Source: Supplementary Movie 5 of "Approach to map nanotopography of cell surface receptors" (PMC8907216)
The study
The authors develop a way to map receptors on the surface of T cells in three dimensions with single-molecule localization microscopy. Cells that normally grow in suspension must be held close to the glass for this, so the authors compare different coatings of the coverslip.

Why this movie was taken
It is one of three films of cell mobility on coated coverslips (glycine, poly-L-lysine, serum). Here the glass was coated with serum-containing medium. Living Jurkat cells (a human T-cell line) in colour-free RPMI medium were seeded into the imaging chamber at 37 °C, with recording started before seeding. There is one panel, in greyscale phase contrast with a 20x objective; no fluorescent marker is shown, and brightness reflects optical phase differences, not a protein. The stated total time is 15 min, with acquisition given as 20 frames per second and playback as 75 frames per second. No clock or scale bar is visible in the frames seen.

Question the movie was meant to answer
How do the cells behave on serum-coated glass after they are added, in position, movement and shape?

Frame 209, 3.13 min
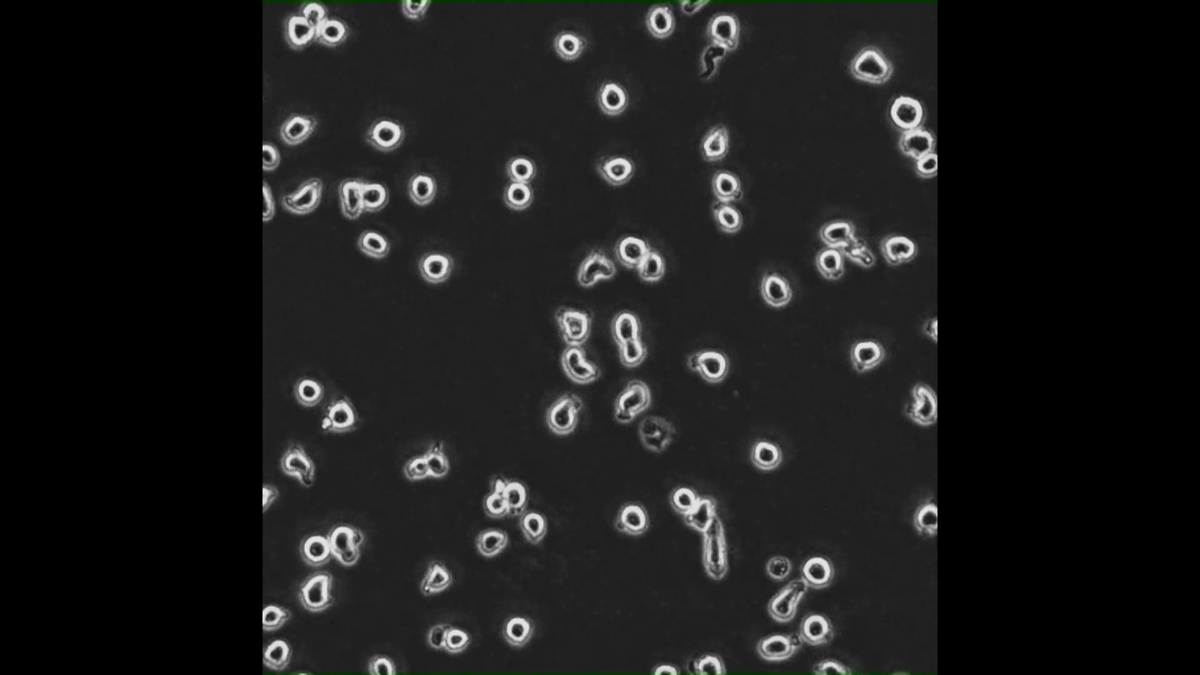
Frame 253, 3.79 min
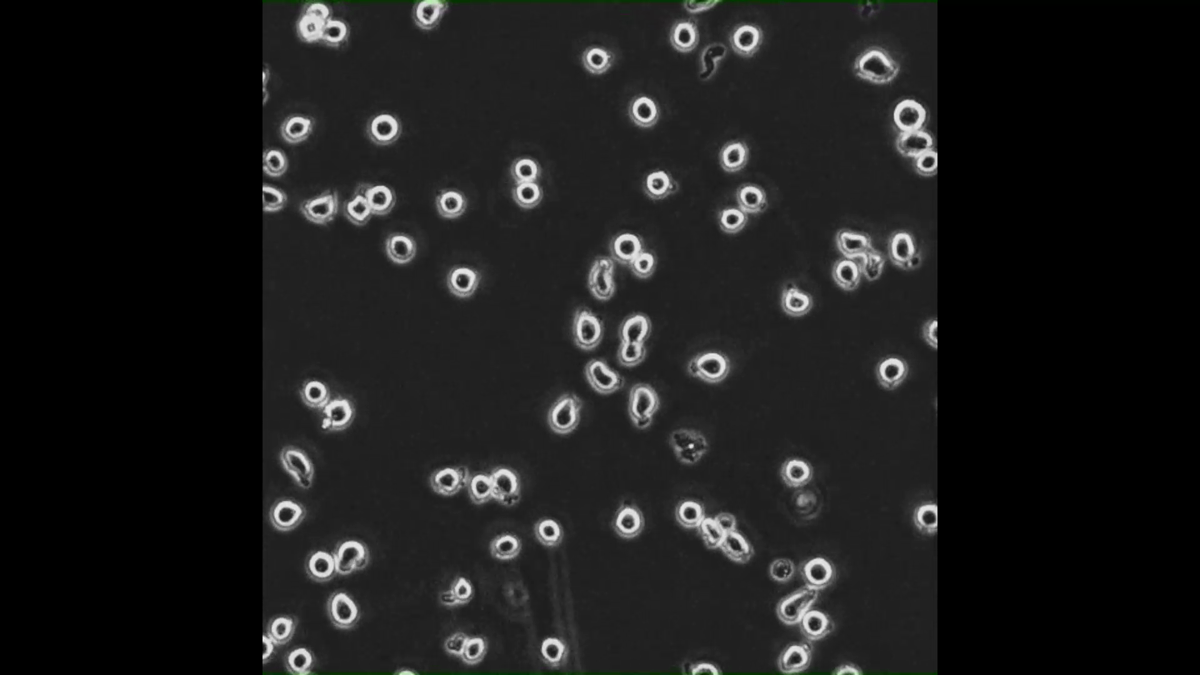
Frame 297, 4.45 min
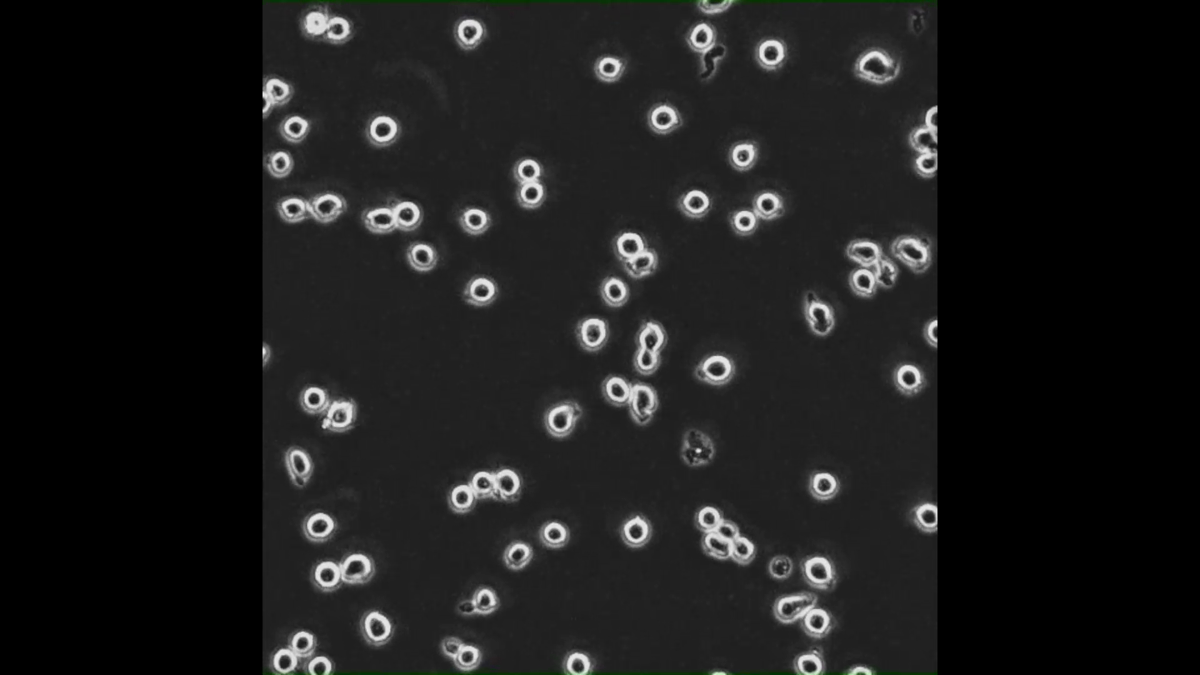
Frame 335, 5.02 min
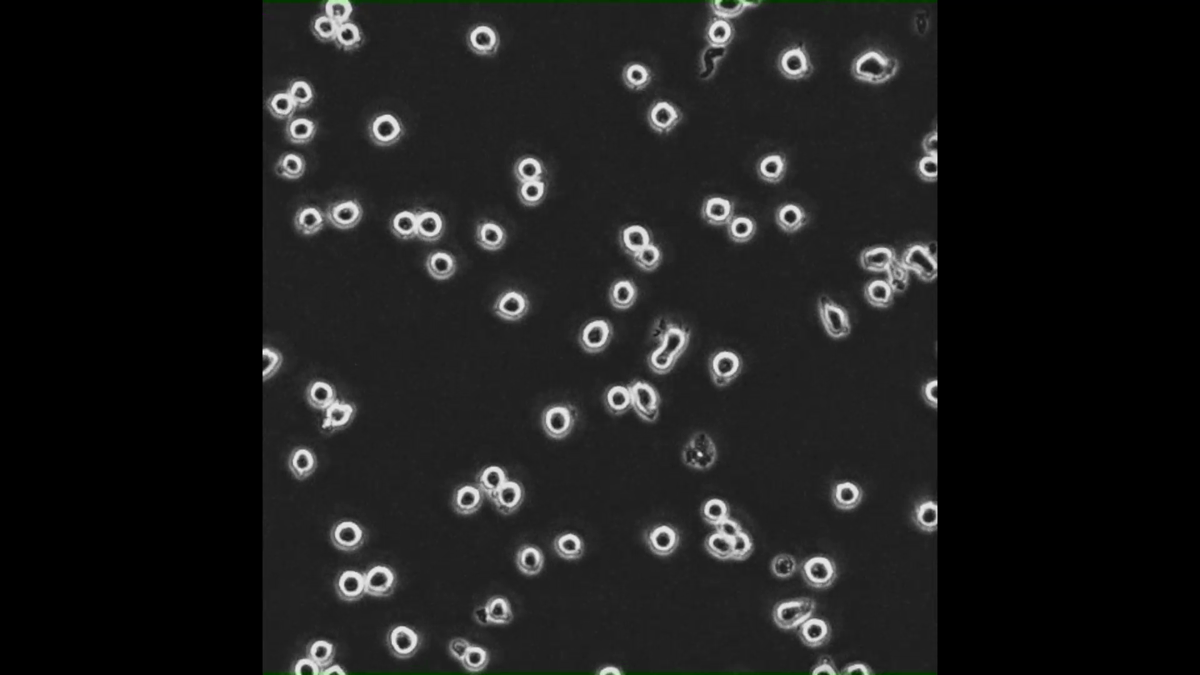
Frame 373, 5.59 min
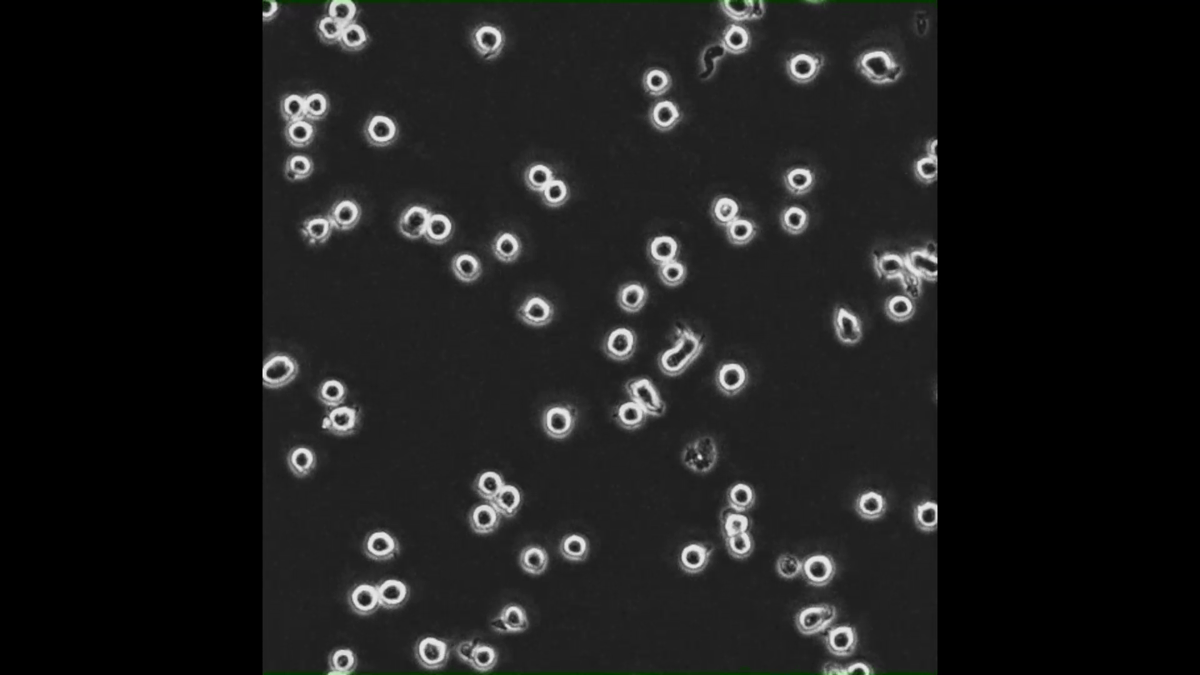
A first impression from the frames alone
Halo-free, dead-looking bodies slide in, slow smoothly and then hold better than most living cells. Three bodies without a normal phase halo come to rest and stay nearly in place. The large granular one slows between about 3.0 and 4.3 min and then hardly moves for more than ten minutes. The faint ghost at upper right enters at about 3.8 min, slows until about 5 min and stays. The small lower-right body drifts for about 3 min and then shifts only slightly, mainly when nudged. Over much of this time many healthy-looking round cells still drift past. Dying cells expose new lipids and lose cortical tension, which could favour nonspecific sticking to a protein layer (established in general, inferred here). For receptor mapping this is a practical warning: selecting the stillest objects on serum could enrich for dying cells. Three is a small number.

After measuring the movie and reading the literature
Two of three pale bodies outlast rolling cells
In one film of T cells on serum-coated glass, two of three pale, dead-looking bodies came almost to rest within minutes and then moved less than nearly all the healthy-looking cells, but whether they are dead, and whether they stick or simply rest there, was not tested.

The tests that would settle this are missing: no viability dye, no detachment test and no systematic count of pale arrivals. What follows concerns motion only, in one film with three bodies.

Intact Jurkat cells roll over serum-coated glass with a common drift. Among them are three bodies without the bright halo, much dimmer than cells. A speck fixed to the glass shows the stage was still.

Two bodies behave as the first reader said. The large granular one slows from 118 px/min at frames 205-213 to 12 at 253-273 and 0.1 at the end. The upper-right ghost falls from 79 px/min to below 1 by frame 333. The third does not slow smoothly: it nearly stops, moves again, and ends up touching cells.

Matching for time on the glass sharpened the result. In the first 0.9 min the bodies moved about as much as new cell tracks. Between 1.7 and 4.7 min no cell (0/25) was as still as either of the first two, and 3/25 were stiller than the third. On the same clock, the ghost was stiller than every cell in six windows; the large body was beaten by 0 to 9 of 51-61 cells, the small one by up to 26/58. Over frames 297-999, 7/38, 2/38 and 9/38 cells were stiller than large body, ghost and small body. So two of three hold better than nearly all cells for minutes, and the third better than most for part of the time. Drift fades late, making late stillness a poor test.

The cause is open. The large body sharpens as it slows, so part of its slowing is settling out of moving fluid. Three similar bodies rest on polylysine, where cells are fixed too, so preference cannot be tested there. The three were noticed because they stayed; one faint speck crossed without settling, perhaps above the glass.

Passive settling and contact is the simplest account, but does not by itself say why two bodies outlast the cells; adhesion or low drag would be needed. A lead exists: late apoptotic Jurkat cells bind bovine vitronectin.

The passages read do not mention these bodies. Fig. 1g counts dying cells on polylysine and glycine, not serum. The authors call serum glass unsuitable for fixation and single-molecule imaging and left out a dying cell from their analysis, so the practical warning has little force here.

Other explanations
1. Dying cells adhere preferentially to the serum layer (about 20%). For: B and O against 0/25 age-matched cells; late apoptotic Jurkat cells bind bovine vitronectin. Against: bodies chosen because they were still; L is beaten by 26/58 cells in one window; similar bodies rest on polylysine; no dye.
2. Low drag of flattened shells, without adhesion (about 10% on its own; overlaps the leading account). For: O is faint and changes form on landing. Against: B is cell-sized.
3. Selection: still bodies stay in view and get noticed. For: one fast faint speck passes, and pale bodies were not counted systematically. Against: the speck may float well above the glass, so it is not clear contact without holding. Selection can inflate any preference but cannot make B and O move less than they do.
4. Fading flow or stage drift (below 5% as a full account). The fixed speck excludes stage drift; B and O stop while the median cell still moves at about 20-25 px/min.
5. Held by neighbouring cells: plausible for L after about frame 373, not for B or O at arrest.

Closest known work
Nearest opened: PMC3087723 (keyword passages). Late apoptotic and necrotic Jurkat cells bind bovine vitronectin from serum. Same: cell line, bovine serum, dead cells. Differs: soluble protein read by antibody and flow cytometry; the passages read show no arrest on a serum-coated surface under drift. Left as new: only the motion record of two pale bodies against tracked cells in one film, with death unproven.

PMC8821584 (opened at keyword passages): label-free live/dead classification from quantitative phase images of HeLa and CHO cells. Same: phase image used to judge viability. Differs: trained against stains, adherent cells, no adhesion question.

PMC3577872 (not opened; opening seen): phosphatidylserine exposure considered to mediate adhesion of dying erythrocytes to vessel wall. Differs: red cells, endothelium.
PMC5349612 (not opened; opening seen): rolling cells and adhesion mapping. Differs: not about dead cells.

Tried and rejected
Counts that went against the reading: cells stiller than the body over frames 297-999, 7/38 (B), 2/38 (O), 9/38 (L); first 0.9 min, 24/41, 30/41, 17/41; L in the later same-clock windows up to 26/58.

Fisher test 3/3 vs 9/38, p = 0.021; with the passing speck 3/4, p = 0.063. Not used as evidence: bodies were picked for stillness and the cut-off set from L.

Tracking loss: 66 cells at frame 297, 38 unbroken tracks to 999, which favours cells that remain in view; the 100-frame windows of a check use 51-61 cells instead.

Template tracking of the speck locked onto a cell after about frame 597 and was discarded.
Landing speed of cells: 42 falling to 21-23 px/min, but tracks begin when a cell is already ring-shaped, so the fall is missed.
Polylysine as a preference test: rejected, cells arrested too.
Stage drift and repeated frames: excluded.

